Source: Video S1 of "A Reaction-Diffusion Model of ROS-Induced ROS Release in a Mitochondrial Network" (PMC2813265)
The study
The authors combine a computer model of a mitochondrial network with imaging of isolated heart muscle cells, to ask how reactive oxygen species (ROS), particularly superoxide, affect mitochondrial membrane potential.

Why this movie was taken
It is part of a test of externally supplied superoxide. By its caption, a guinea-pig ventricular myocyte was loaded with TMRM (mitochondrial membrane potential; brighter means more polarised) and CM-DCF (ROS; brighter means more oxidised probe), partially permeabilised with 25 µg/ml saponin, and exposed to 10–20 µM KO2, a superoxide donor. Two-photon microscopy, one frame every 3.5 s. The caption gives upper panel = membrane potential, lower panel = ROS. Unsure: the file was matched by caption and file order; the red/green colours of the lower panel and the yellow arrow are not explained, and the lower panel may be a processed map rather than raw ROS signal. The times of KO2 addition and the scale are not given, and no clock is printed.

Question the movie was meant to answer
Do mitochondrial membrane potential and ROS signal change during exposure to KO2, and if so, where in the cell and with what time course?

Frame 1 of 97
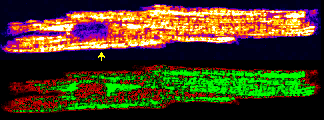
This ventricular myocyte is packed with mitochondria, lying in long rows between the myofibrils and supplying the ATP for contraction. Their respiratory chains pump protons out of the matrix, and the resulting inner-membrane voltage draws in the cationic dye TMRM. The chain also leaks superoxide, which matrix and cytosolic enzymes normally scavenge. Saponin has made the plasma membrane leaky so that superoxide from KO2 can reach the mitochondria. In other cardiac work, superoxide is thought to open inner-membrane anion channels, letting the voltage collapse and more ROS escape to neighbouring mitochondria, a regenerative process called ROS-induced ROS release [PMC7519669]. The experiment asks whether an external supply can trigger this.

For now the network is energised: TMRM is strong in lengthwise rows along nearly the whole cell, with weaker signal at the ragged tips. The one large TMRM-poor area is probably the nucleus, which lacks mitochondria; tapered clusters of strong CM-DCF flank its two ends, as perinuclear mitochondria would. A depolarised patch is less likely but cannot be excluded from one frame. The lower panel behaves as a graded intensity map that clips at its top. In the companion 30 µM recording, regions pass from the class dominating here to the other class and then to none as CM-DCF is lost, so the dominant class marks stronger CM-DCF. Oxidised probe is therefore already stronger in the half away from the nucleus and weakest at the ragged tips. Whether this reflects uneven ROS or uneven loading, and whether KO2 is already present, is unknown.

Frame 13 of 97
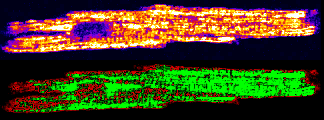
The mitochondrial network stays energised over these roughly 42 s while oxidised CM-DCF builds up. TMRM changes little in the rows along the upper side, the far half and the lower edge. The TMRM-poor area darkens only slightly. A thin fringe at its mid-cell border dims around frames 10–11, but it had brightened over the preceding frames and the cell drifts a little at the same time. A few rows of mitochondria next to a nucleus may be flickering in voltage or moving in and out of focus; a patch of spreading depolarisation is not established, and a nucleus remains the better reading of the area.

CM-DCF rises gradually, most clearly after about frame 8. It gains in the far half, in mid-cell and in the upper rows, and begins to rise over the nucleus, while the tips gain less. Oxidation is therefore probably increasing among mitochondria that are still polarised, as would be expected if superoxide production or supply outpaces scavenging. Its source, KO2 or the mitochondria themselves, cannot be told apart here.

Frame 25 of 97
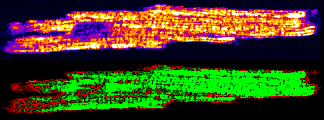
Most of the mitochondrial network holds its voltage while oxidised CM-DCF keeps building, but the ragged tips begin to lose TMRM. Over these 42 s or so, TMRM stays almost unchanged in the far half and falls by about 15–20% in the lower lobe and upper tip. This selective fading points to an early, local voltage loss rather than bleaching, which should affect all rows. The TMRM-poor area does not advance; the fringe that dimmed around frame 11 regains dye by about frame 19, which fits a nucleus bordered by mitochondria that flicker or shift in focus. A self-propagating collapse should have kept recruiting neighbours.

CM-DCF rises in the far half, mid-cell, upper rows and over the nucleus, gradually rather than as a sharp wave, but not in the fading tips. ROS is probably accumulating without yet opening enough inner-membrane channels to collapse the network. Remaining scavenging capacity probably keeps most mitochondria below that threshold.

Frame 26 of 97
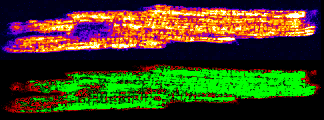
The network remains energised across this single 3.5 s step, with TMRM still strong in the long rows over most of the cell. The one place that may be changing is the mid-cell border of the TMRM-poor area, where a thin fringe of mitochondria looks dimmer, extending the area slightly in the direction it moved around frame 11. If the fringe stays dim, these mitochondria are losing voltage and the border is less settled than I suggested at frame 25; for now the difference is close to frame-to-frame flicker, and a small focus shift around a nucleus could produce it.

In the lower panel, the mid-cell pattern reshuffles in small specks without net gain, so there is no ROS burst to match the fringe. In other cardiac myocytes, regenerative depolarisation can cross much of the cell within seconds, so its absence suggests that most mitochondria are still below that threshold.

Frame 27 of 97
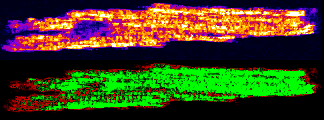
The mitochondrial network keeps its voltage over this step, and what changes is the cell's position. The whole myocyte jumps sideways, with the ragged end, the mid-cell and the far end all moving the same way by a similar amount and without visible shortening. A passive jolt of the cell fits this better than a contraction, which should draw the ends together. The TMRM-poor area looks rounder, probably because the jolt brings slightly different mitochondrial rows into focus. The dim fringe I flagged at frame 26 does not extend further, and part of it has TMRM again; it was more likely flicker or focus than spreading depolarisation.

In the lower panel, a crosswise banding becomes clearer in the rows beside the area, at about the spacing expected if mitochondria are lined up with the sarcomeres. CM-DCF rises over the nucleus by about a fifth but stays level in the far half. Because the gain arrives with the movement, it is more likely refocusing than a ROS burst.

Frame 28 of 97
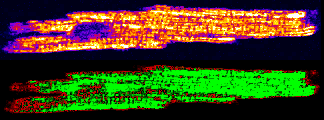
The mitochondrial network stays polarised over this 3.5 s step while the myocyte returns almost to where it lay at frame 26. The tips, mid-cell and far end move back together, so the displacement at frame 27 was a brief jolt of the whole cell rather than a drift or a lasting contraction. TMRM hardly changes in the upper rows, the far half or the lobe.

The TMRM-poor area now looks like a smooth, well-bounded oval lying along the cell's long axis. This supports a nucleus with mitochondria packed around it, although some depolarised neighbours could still add to its border. Changes in its outline during the jolt are not good evidence of spreading voltage loss.

In the lower panel, the extra CM-DCF over the nucleus disappears again with the return movement, which confirms that it came from the changed focal plane. Neither panel shows a ROS burst or regenerative depolarisation starting here.

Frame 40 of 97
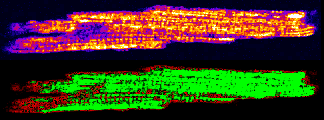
Mitochondria at the ragged end near the probable nucleus lose voltage gradually, while the upper rows and far half stay mostly energised. Over about 42 s, TMRM falls by roughly 30% in both tips, mainly between frames 28 and 37, and then levels off. The lower edge of the far half loses about a fifth, the upper rows and the rest of the far half only about a tenth. This supports the tip depolarisation I suspected at frame 25. The nuclear oval blurs as its surroundings dim and its interior brightens slightly, as expected if failing mitochondria release TMRM, though a focus shift could contribute. This slow, graded decline is unlike a regenerative wave. Perhaps these end mitochondria face more superoxide or saponin damage, or have weaker scavenging.

In the lower panel, CM-DCF weakens at the same tips and along the lower edge of the far half, while it holds or rises in the upper rows, mid-cell and far half. Local probe loss or defocus could explain this; no ROS burst accompanies the voltage loss.

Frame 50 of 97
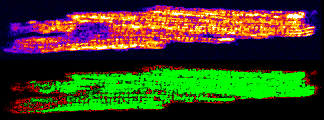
The mitochondria at the ragged end stop losing voltage over these 35 s or so, and the rest of the network stays energised. TMRM at the two tips levels off and regains a little, but only about a fifth of what it lost by frame 40. The probable nucleus darkens again into a more distinct oval. A small focus shift may therefore have contributed to the dimming at frame 40, but most of the loss persists, so lasting depolarisation of part of the tip mitochondria still fits. Slight repolarisation is possible too.

CM-DCF recovers in the tips almost to its level at frame 25, and it gains gradually over the nucleus and the upper rows. Its retreat from the lobe at frame 40 was thus largely reversible, which suits refocusing better than permanent probe loss. If oxidation is rising elsewhere, these mitochondria are tolerating it, with no regenerative collapse so far.

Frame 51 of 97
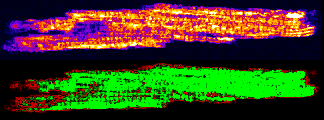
The mitochondrial network stays energised over this 3.5 s step, while the half of the myocyte containing the probable nucleus swings slightly sideways. Its two tips and lower edge move together, mid-cell follows and the far end stays put. The cell does not visibly shorten, so a small pivot or flexing fits better than contraction.

TMRM is unchanged in the tips, mid-cell and far half once the swing is allowed for; thin dark gaps between rows in mid-cell look different because slightly different mitochondria now lie in focus. The nuclear oval keeps roughly its size, with no depolarisation front leaving it. CM-DCF reshuffles in specks in mid-cell and beside the nucleus without a net loss or gain, and it holds in the far half. Neither voltage nor oxidation has measurably changed in this step.

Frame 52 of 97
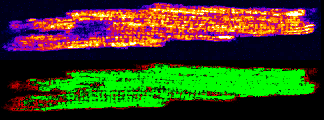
The mitochondrial network keeps its voltage over this 3.5 s step, while the far half of the myocyte now shifts sideways and the two tips beside the probable nucleus move much less. The cell keeps its length, so the end that stayed put at frame 51 seems to be following the other half in a passive pivot rather than contracting.

TMRM holds in the tips and falls only slightly in mid-cell and the far half, where fine crosswise banding shows mitochondria in register with the sarcomeres. The nuclear oval darkens and its border sharpens, and the rows just beneath it dim by about a fifth. Because this comes with the movement, a refocused nucleus fits better than fresh depolarisation, although one step cannot exclude it.

CM-DCF rises a little over the nucleus, the lower lobe and the lower edge of the far half, again alongside the movement, so it is not good evidence of a ROS change. The tips remain weak in both panels, and no regenerative collapse has started.

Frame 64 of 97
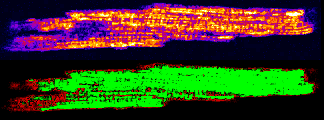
Mitochondria at the ragged end are losing voltage again, while most of the network stays energised. Over these 42 s or so, TMRM falls by about a quarter to 30% in both the lower lobe and the upper tip, most clearly by frame 64, yet the bright row along the lower edge nearer mid-cell persists. Rows along the lower edge of the far half lose a similar share, whereas the far half as a whole loses only about 5%. The nuclear oval stays recognisable and the cell barely moves, so real depolarisation is a good fit, although local tilt remains possible.

In the lower panel, CM-DCF weakens in the same lobe and far lower edge while it keeps rising in the upper rows, mid-cell and over the nucleus. The class filling the lobe is the weaker end of the intensity scale, so it does not mark rising ROS there. Depolarised mitochondria may be losing probe, or a tilt may be lowering both signals. CM-DCF is not simply a copy of TMRM, since it builds over the TMRM-poor nucleus. The slow, confined change suggests local vulnerability rather than a cell-wide regenerative wave.

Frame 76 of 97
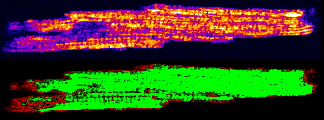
The mitochondrial network largely holds its voltage over these 42 s, and the fading at the ragged end pauses. TMRM in the lower lobe and upper tip is level with frame 64, and the upper rows and far half hardly change. Two places along the lower side do weaken: the lobe end of the strong lower-edge row dims by about a tenth, and a bright stretch at the lower edge of the far half fades between about frames 72 and 75, having brightened beforehand. These may be small groups of mitochondria losing voltage, but they are not a front advancing from the lobe.

The ragged end flicks sideways at frame 67 and returns in the next frame, while the far end hardly moves; no lasting voltage change follows it.

CM-DCF recovers in the lobe and along the far lower edge to well above its level at frame 64, although TMRM in the lobe does not. Part of the CM-DCF dip at frame 64 was therefore probably focus or tilt, whereas the TMRM loss in the lobe looks lasting. Oxidised probe staying in mitochondria that have lost some voltage would fit. No ROS burst is seen.

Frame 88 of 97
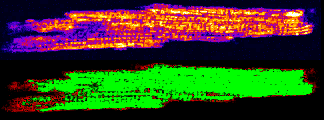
Most of the mitochondrial network keeps its voltage over these 42 s or so, with small further losses in two places along the lower side. TMRM falls by about a fifth along the lower edge of the far half, mostly before frame 80, and by about a tenth at the lobe end of the strong lower-edge row. The lobe itself, the rows between the probable nucleus and the lower edge, the upper rows and the far end stay almost level. The nuclear oval merges with its neighbours mainly because its own signal rises slightly, perhaps from released dye or a small tilt, rather than because the rows beside it dim. Local losses in separate places fit scattered mitochondria failing gradually better than a front creeping from the lobe.

CM-DCF changes little, rising slightly over the nucleus and elsewhere, so no local ROS burst is evident; the upper rows and far half are clipped at the top of the map, which could hide a further rise. Superoxide may be exhausting scavenging unevenly, with enough polarised neighbours remaining to prevent cell-wide collapse.

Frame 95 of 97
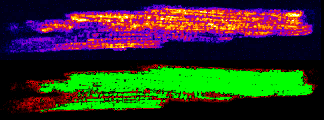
Mitochondria at the ragged end and along the lower side now lose voltage much faster. Within about 25 s, and most steeply after frame 91, TMRM falls by about half in the lower lobe and in the upper tip, and a dim strip runs from the lobe beneath the probable nucleus to the lower edge of the far half. The lower rows at the far end lose about a quarter. Upper rows lose only about a tenth and stay energised, and part of the lower-edge row holds out beyond the strip. Failing mitochondria may be recruiting neighbours along the rows, but no sharp front crosses the cell; in guinea-pig myocytes elsewhere, regenerative waves travel at about 10 µm/s [PMC7077512] and would cross the cell in far less than this interval.

CM-DCF now falls in the same places, by nearly half in the lobe and upper tip and by over a third along the far lower edge, and more modestly over the nucleus, while it stays at the top of the map in the upper rows. A falling signal does not indicate a ROS burst. Loss of oxidised probe from failing mitochondria would fit, as in the companion 30 µM recording, whose caption attributes joint loss of TMRM and CM-DCF to permeability transition. Local tilt could also contribute, although the surviving lower-edge row argues against simple defocus of that whole side.

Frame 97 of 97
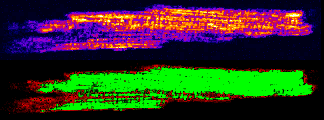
Mitochondria in the lower-side band lose a little more voltage over these last 7 s, but the collapse stays local. TMRM dims slightly along the strip between the probable nucleus and the surviving lower-edge row, and along the lower edge toward the far half, while the lobe and upper tip have levelled off at their lowest values. The upper rows and most of that lower-edge row stay energised, so the spread seen at frame 95 has not become a cell-wide wave by the end of the recording, about 5.6 minutes in.

CM-DCF thins further along the same strip. Probe loss from depolarised mitochondria fits, perhaps through permeability-transition pores; a slight tilt remains possible. A few new gaps near the far lower edge are too small to call.

Overall, the movie shows patchy depolarisation that begins at the ragged tips within the first 90 s, deepens in steps, and spreads along one side in the last half minute. Uneven superoxide exposure, scavenging or saponin damage may explain it, but with KO2 timing unknown, the movie cannot establish the trigger.

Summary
Heart-cell mitochondria hold their inner-membrane voltage by pumping protons, and that voltage retains TMRM. Their enzymes scavenge superoxide; in other cardiac work, when scavenging fails, superoxide opens inner-membrane channels, voltage collapses and released ROS can recruit neighbouring mitochondria [PMC7519669].

At the start the network was energised around a TMRM-poor oval, probably the nucleus; a similar oval lies in the same place in the companion 30 µM recording, whose cell outline matches closely. Oxidised CM-DCF rose from the first minute through mid-cell, the upper rows and over the nucleus. The part of the cell clipped at the top of the map grew from about 20% to over 50% by 170 s and to nearly 70% by about 310 s. TMRM fell first at the ragged tips, by about 40–50% between frames 13 and 40 (42–137 s), while the far half lost only about a tenth. The tips steadied, faded again between frames 52 and 64, and steadied once more. After about frame 89, TMRM halved again in the tips and a dim band formed along the lower side. By 336 s the tips kept only about a quarter of their starting TMRM display level, and the upper rows about two thirds, that slower decline perhaps partly from bleaching. No cell-wide collapse occurred. Uneven scavenging, superoxide exposure or saponin damage may explain the pattern.

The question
The movie answers this partly. Membrane potential probably changes: TMRM falls in steps at the ragged tips (frames 13–40, 52–64 and 89–95) and joins a band along the lower side at the end (frames 91–97), while most upper rows keep it. The ROS signal rises earlier and more widely, building for minutes in mitochondria that stay polarised. It does not rise lastingly in the tips that lose voltage first, so local ROS build-up is not seen there. At the end it falls with TMRM in the failing band. The companion recording at 30 µM shows both dyes lost from the same ragged end first, attributed by its caption to permeability transition; the final joint loss here may be a partial version. The movie cannot show that KO2 caused any of this, because its timing and an untreated control are missing; imaging light could also oxidise the probe, the map is clipped, and tilt or bleaching may contribute.

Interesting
1. A polarised row along the lower edge survives beside the failing band (frame 97), its middle keeping about as much TMRM as the upper rows. Mitochondria there may scavenge better or be poorly coupled to failing neighbours. I am moderately sure of the pattern and unsure of the cause. Z-stacks would exclude tilt; a glutathione-redox sensor, or local scavenger depletion, would test the mechanism.

2. Tapered clusters at both ends of the probable nucleus carry strong CM-DCF at frame 1, before it fills the surrounding rows. Perinuclear mitochondria may oxidise, or load with probe, earlier. Confidence is low to moderate. A nuclear dye and a ratiometric mitochondrial ROS sensor across many cells would test this.

3. CM-DCF over the TMRM-poor oval rises steadily until about frame 88, then falls somewhat. Oxidised probe may enter the nucleus, or the oxidant may reach it. Confidence is low, since out-of-focus mitochondria could contribute. Nuclear- and matrix-targeted redox sensors, with raw CM-DCF intensities, could separate these.

